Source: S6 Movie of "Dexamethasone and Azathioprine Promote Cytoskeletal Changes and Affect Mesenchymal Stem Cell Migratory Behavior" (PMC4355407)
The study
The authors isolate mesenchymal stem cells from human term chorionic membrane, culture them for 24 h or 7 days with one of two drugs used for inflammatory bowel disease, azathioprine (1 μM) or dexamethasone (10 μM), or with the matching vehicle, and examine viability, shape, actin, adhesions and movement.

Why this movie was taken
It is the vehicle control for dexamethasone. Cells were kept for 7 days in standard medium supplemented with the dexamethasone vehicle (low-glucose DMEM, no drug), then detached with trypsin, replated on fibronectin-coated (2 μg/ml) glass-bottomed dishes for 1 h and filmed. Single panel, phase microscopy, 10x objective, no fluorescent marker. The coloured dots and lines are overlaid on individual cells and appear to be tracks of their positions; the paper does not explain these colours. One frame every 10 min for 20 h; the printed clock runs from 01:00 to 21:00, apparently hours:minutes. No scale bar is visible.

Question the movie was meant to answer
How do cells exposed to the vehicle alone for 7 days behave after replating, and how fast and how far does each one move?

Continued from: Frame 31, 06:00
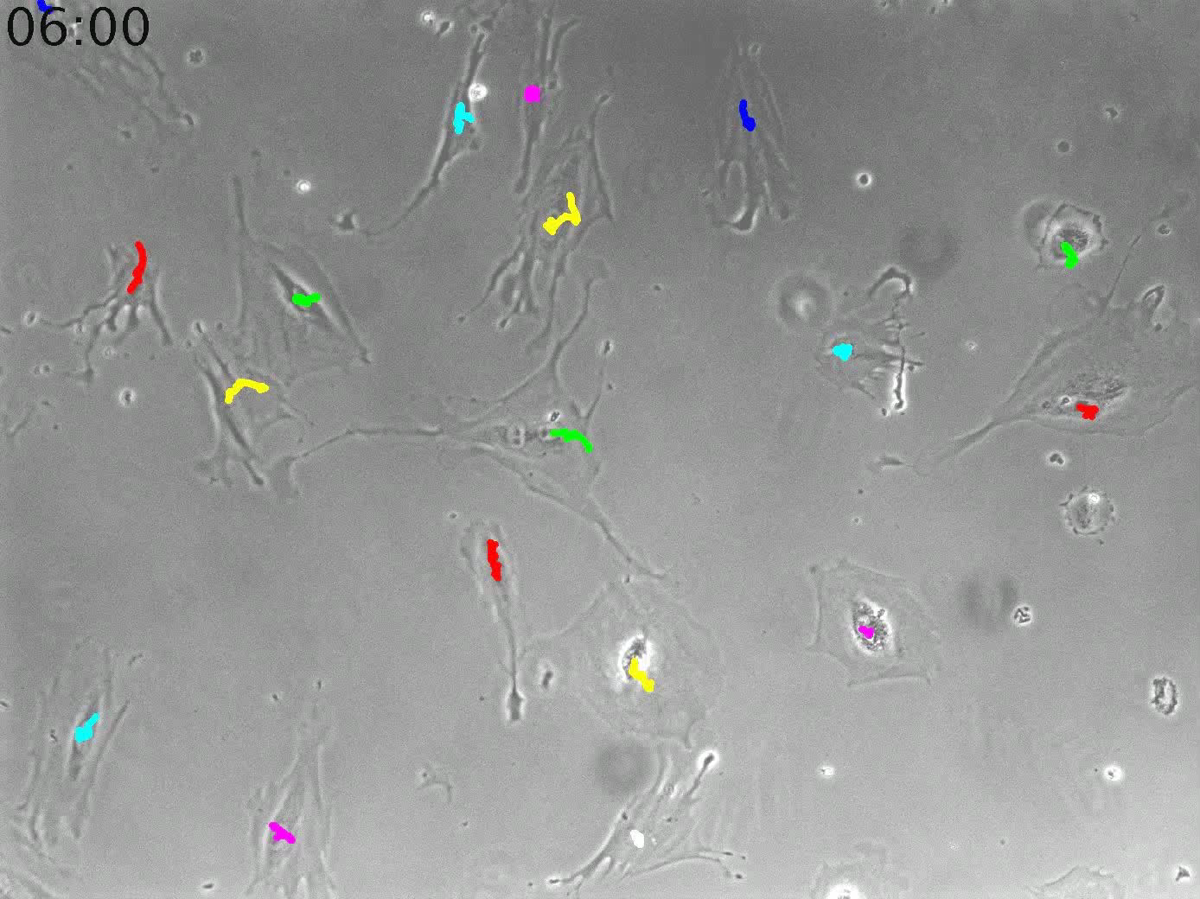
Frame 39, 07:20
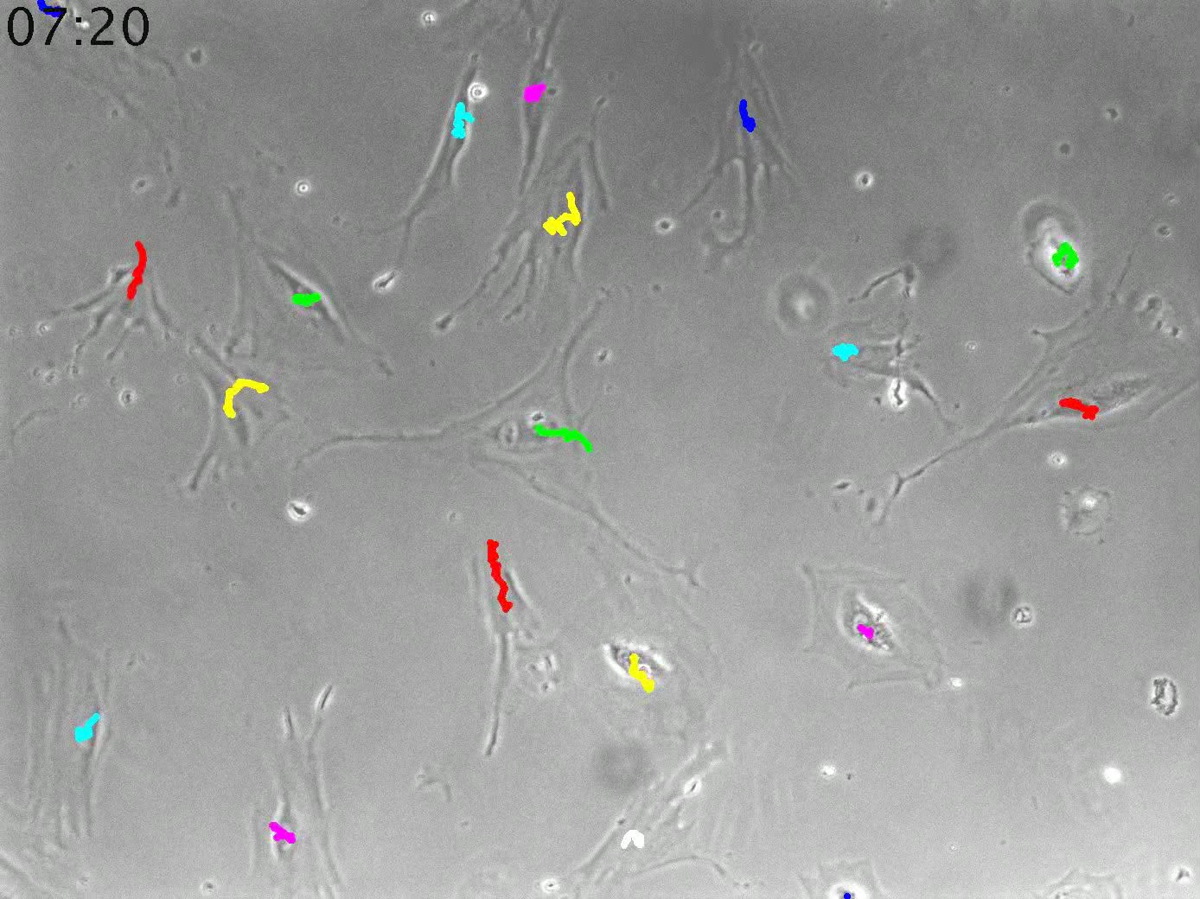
Cell bodies are beginning to follow their processes, so traction now produces some net movement. The small cell below the central one thins its knobbed stalk, rebuilds it into a longer taper, and shifts its body along it. This revises my view that its protrusion was unproductive: the body followed, but late. The large angular cell narrows and moves early toward its long arm, whose tip then extends further and forks. Probably adhesions there now hold well enough for actomyosin to pull the body forward.

The central cell likewise creeps toward its lateral arm, although the arm's broad end fan is lost and the small cell ahead remodels away from it; that fits contact inhibition, but ordinary tip turnover would look the same.

Opposite them, the late-spreading cell beside the angular one retracts its skirt and becomes bright and compact by 07:10. Adhesion loss, a contractile episode or pre-mitotic rounding could explain this; no division is visible. The discoid cell's centre elongates while its lamella thins.

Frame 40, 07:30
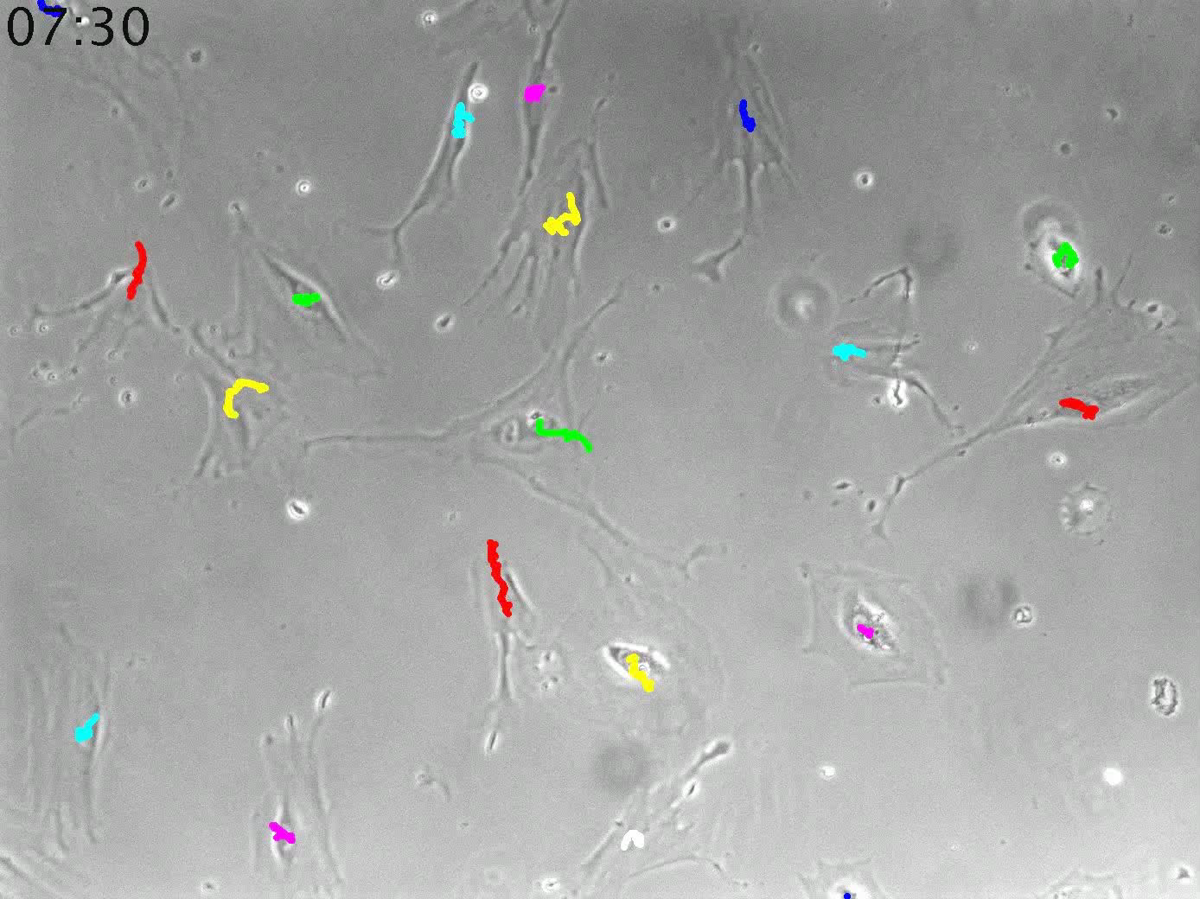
The cells are still swapping adhesions at their process tips, and in this interval several tips let go while others fan out. The multi-armed cell between the central cell and the upper group pulls its longest arm back, leaving a bright knob at the old tip. Probably contraction outpaced adhesion release there and stranded a piece of membrane. The small cell below the central one shows a similar bright knob beyond its shortened stalk, although a thin connection may persist; its body creeps only slightly further.

The cell at the upper edge does the opposite, replacing its hooked tip with one longer, fan-tipped process. The central cell's lateral arm remains a stub-ended strand, while its lower process broadens and swings its fan sideways. The large angular cell flattens its concave upper margin, so lamella advances between anchored corners even as its long arm persists. A branched neighbour's body shifts toward its process, now almost touching that arm. The compact bright cell has neither divided nor respread.

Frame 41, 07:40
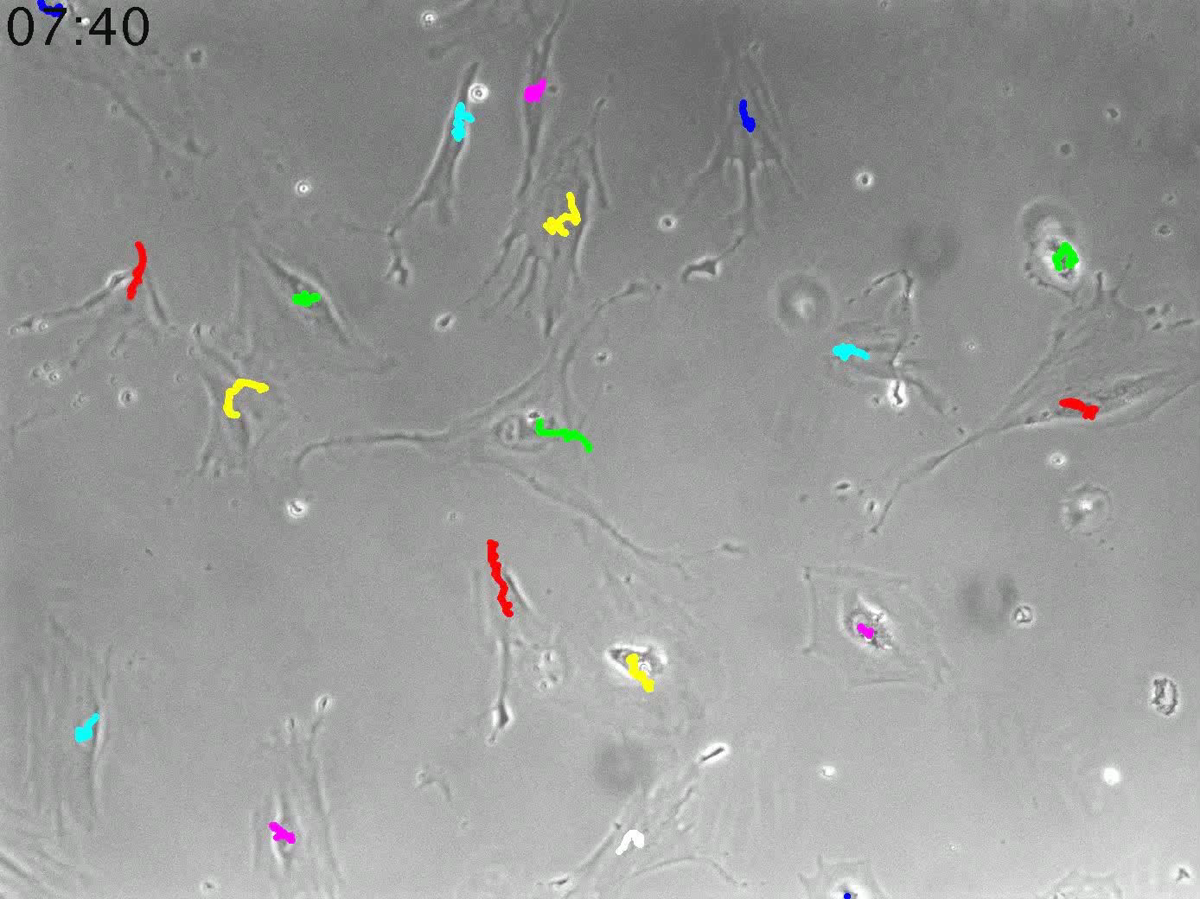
The cells go on trading protrusions at opposite tips, with almost no body movement. Beside the branched cells on the far side, the spindle-shaped cell loses its thin, knobbed upper spike while its opposite end broadens into a faint fan, consistent with adhesion loss at one pole and new actin-driven spreading at the other. Its two branched neighbours, whose arms had met or nearly met, now show a gap: one arm shortens while the other cell's tip forms a small fan. This could be contact inhibition, though ordinary turnover remains possible.

The central cell bends the end of its lateral arm, widens its upper tip and carries its lower process further outward, so all three arms remain active. The upper elongated cell now bears a compact tip on a thin stalk.

The small cell's bright knob now appears as a fan continuous with its stalk, so it was probably never stranded. The compact cell stays undivided.

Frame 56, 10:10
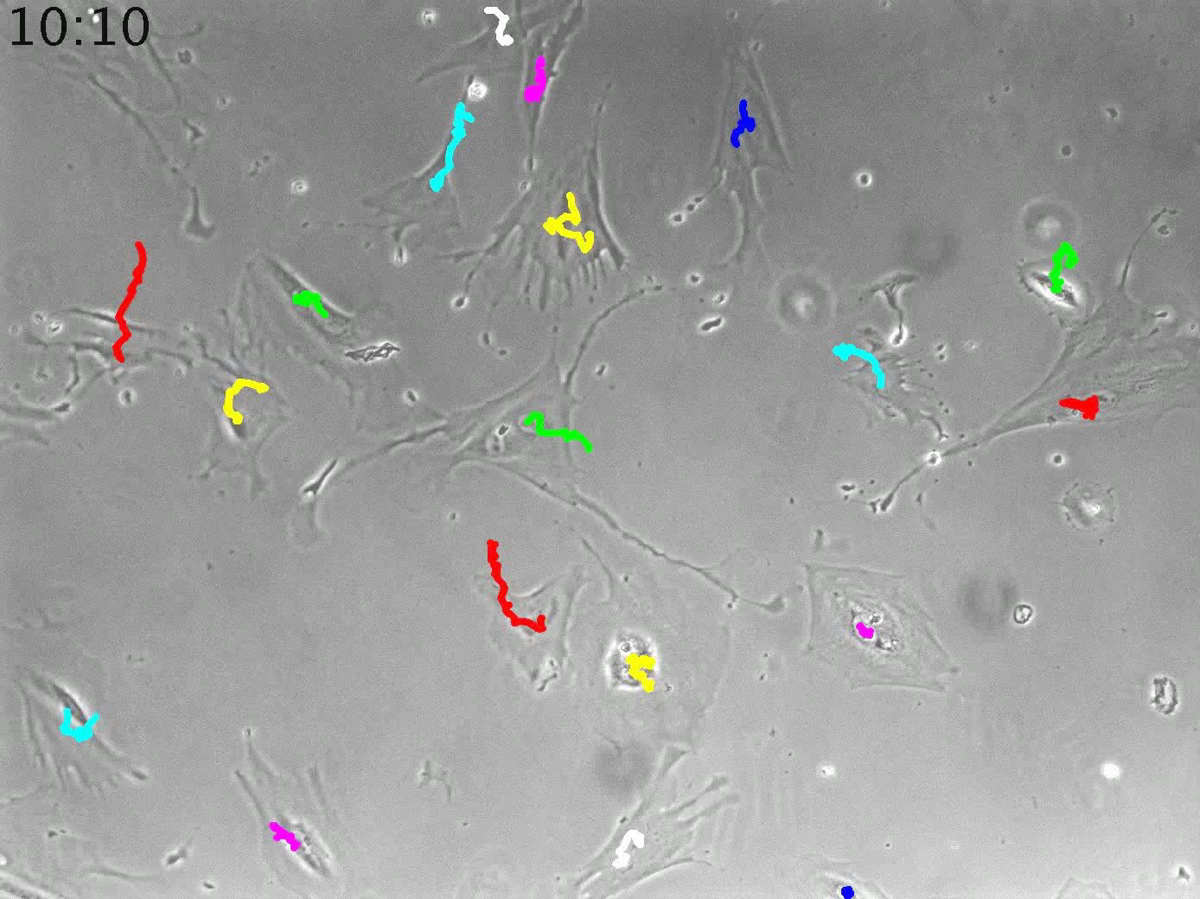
Several cells now turn protrusion into real displacement, paying for it by releasing old adhesions. The small branched cell beside the angular one shows this best. By 08:30 its new process reaches the angular cell's long arm, and a bright knob persists at the contact through 09:40. Meanwhile the hooked strand across its spikes lets go at one end. That strand is not one of its arms: it is a small separate body that lay beside it at 01:00, with its own thin lamella, joined to it by at most a fine thread. Between 09:30 and 09:50 the strand's lower end recoils into a bright, rounded mass, so it was probably under tension. By 10:10 the branched body has shifted along its own process, perhaps freed from a restraint, though timing alone cannot show that. The contacting process has thinned and may have let go, so lasting attachment is unproven.

The small cell below the central one withdraws its long stalk between 08:20 and 09:00, turns sideways and broadens a lamella toward the discoid cell, so its earlier direction did not last. The upper elongated cell advances slightly along its process, whose tip forks by 09:30 and then shortens.

The compact cell becomes a bright spindle without dividing, making mitotic rounding unlikely; reversible contraction or partial detachment fits better. The angular and square-cornered cells hardly move.

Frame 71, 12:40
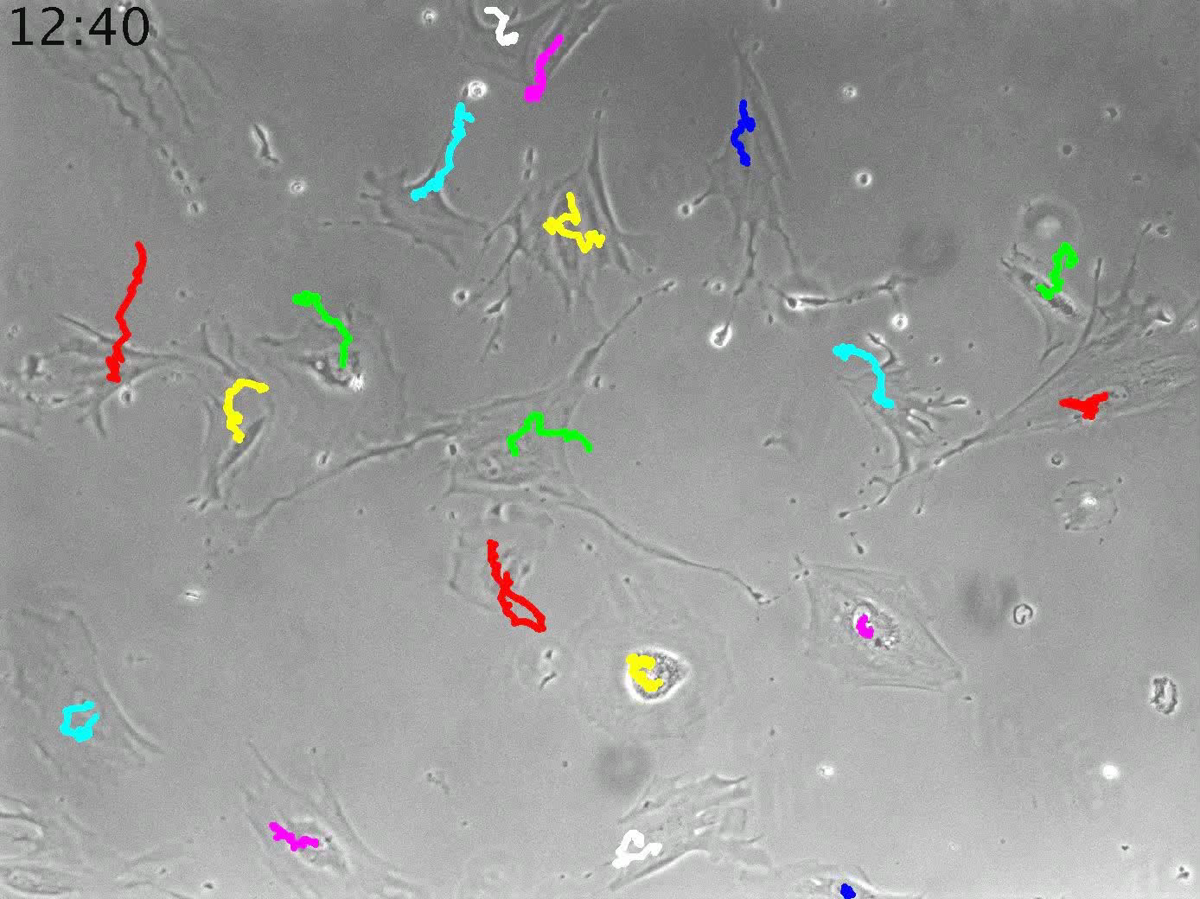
The cells are now turning traction into displacement without agreeing on a direction, so path length and net travel diverge. The small cell below the central one reverses, extends a process back the way it came and carries its body nearly to its starting point, closing its track into a loop. Its front near the discoid cell probably lost out to a new one.

The spindle cell beside the cluster slides along its axis while a broad lamella opens ahead. Between about 11:50 and 12:30 it moves fastest, at nearly twice its earlier pace, as its rear shortens, its body compacts and its path turns; rear release would explain the burst.

Retracting processes leave pieces or round up: the upper elongated cell's arm ends by 11:20 in a bright knob, still joined by a thin thread, while a process at the field edge leaves a row of beads. The small separate body near the branched cell grows a new arm sideways and by 11:20 is a two-ended strand. This suggests working actin, whether it is a fragment or a small cell; other work reports that cells without nuclei can still polarise and migrate on flat surfaces [PMC7500557].

The discoid cell's centre thickens and rounds inside its persistent lamella, suggesting contraction. The compact cell flattens again, favouring reversible contraction.

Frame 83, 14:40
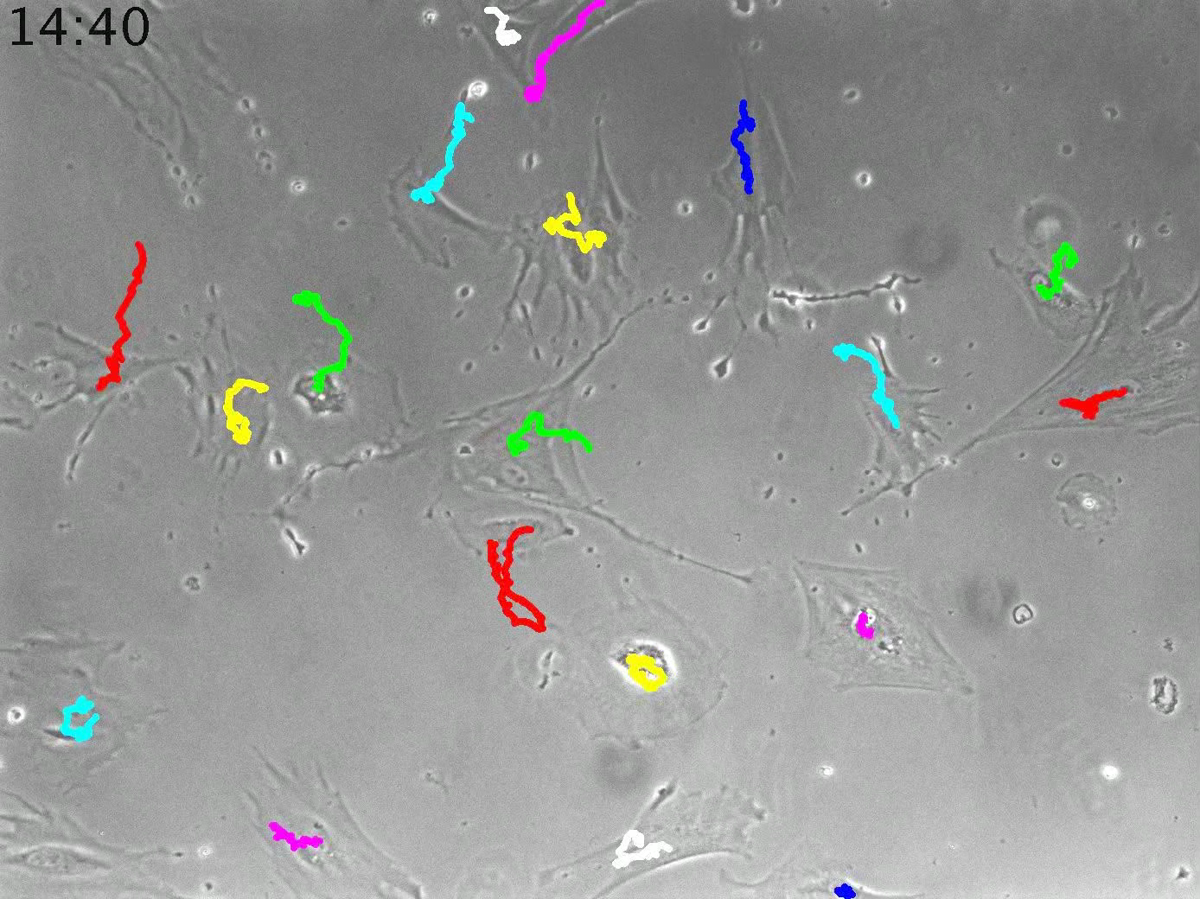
The cells are shedding adhesions that no longer pay off, and neighbours increasingly shape their movement. The central cell loses part of the end of its long lateral arm: the tip thins and forks, then from about 13:50 one dark branch lies pinched off beyond it, and the remaining arm becomes kinked and beaded. Probably anchored membrane outlasted the cytoskeleton supporting it. The cell's other two arms hold, and its body scarcely moves.

The small cell climbs to the central cell's lower margin, then turns and spreads along it instead of crossing. This favours contact inhibition or guidance, although hidden thin overlap remains possible. The spindle cell curves back toward its branched neighbour and draws its body into a compact mass.

The upper elongated cell shortens its forked processes, strands knobs and fragments, and still carries its body forward. The branched cell slides along toward the angular cell's arm, while the angular cell shifts away from that arm.

The separate strand stays put and grows beaded, weakening my suggestion of working actin and fitting a deteriorating fragment. The discoid cell keeps its lamella.

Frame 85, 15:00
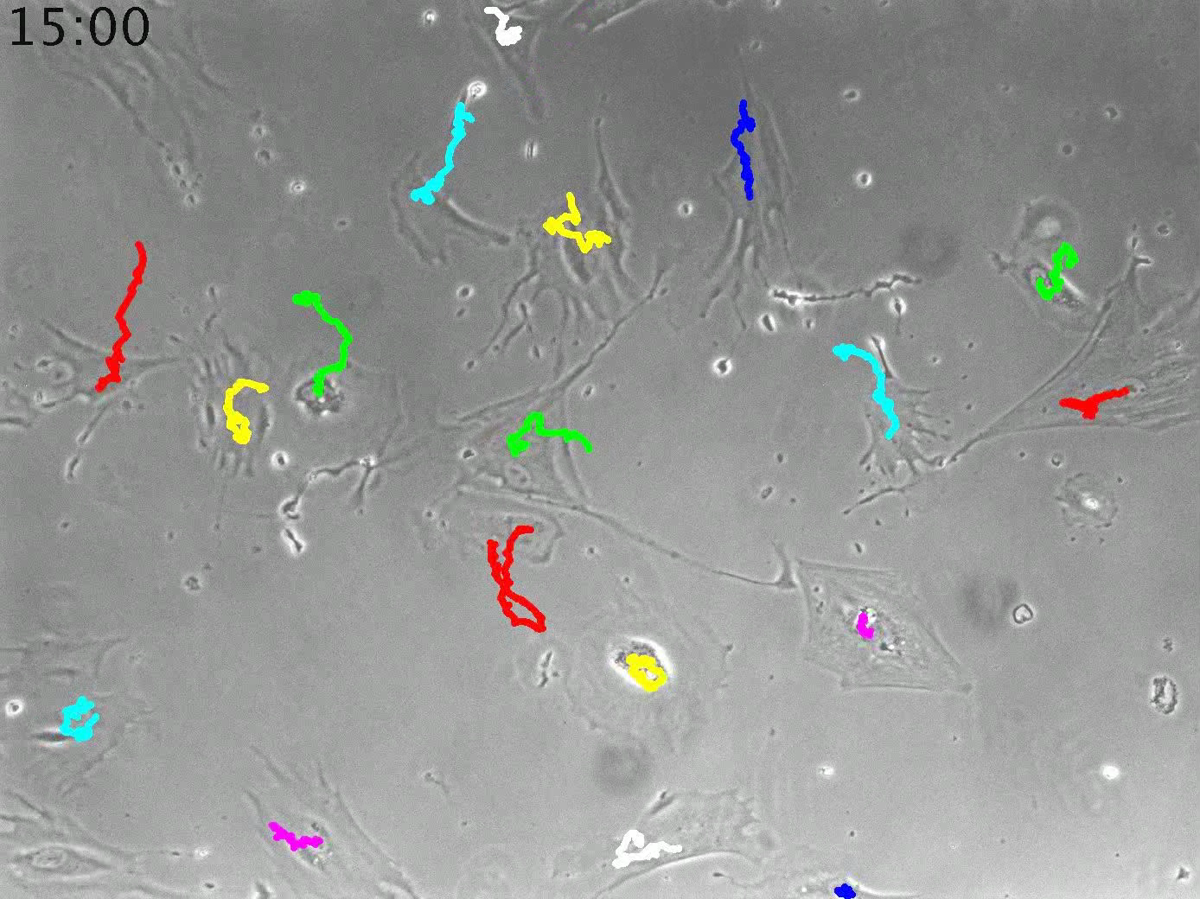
The central cell is rebuilding protrusions at ends that had seemed spent, while its body stays put. Its beaded lateral arm sprouts new branches just behind the kink, so the shaft still supports outgrowth; this corrects my picture of an arm simply failing, at least away from its broken tip. The upper arm sheds its bent, beaded end and forms a short fork further back. The lower arm lengthens until it reaches the square-cornered neighbour, where its tip spreads sideways along the margin rather than clearly over it. Probably local actin assembly restarts where adhesions still hold, and the neighbour's edge limits forward spreading, though thin overlap could be missed.

The upper elongated cell draws in its processes beyond the pieces it stranded and creeps forward only slightly, so retraction outpaces body movement. The small cell keeps its curved lamella against the central cell's margin without crossing. One track at the upper edge ends, probably because that cell's body left the field, so its travel can no longer be followed.

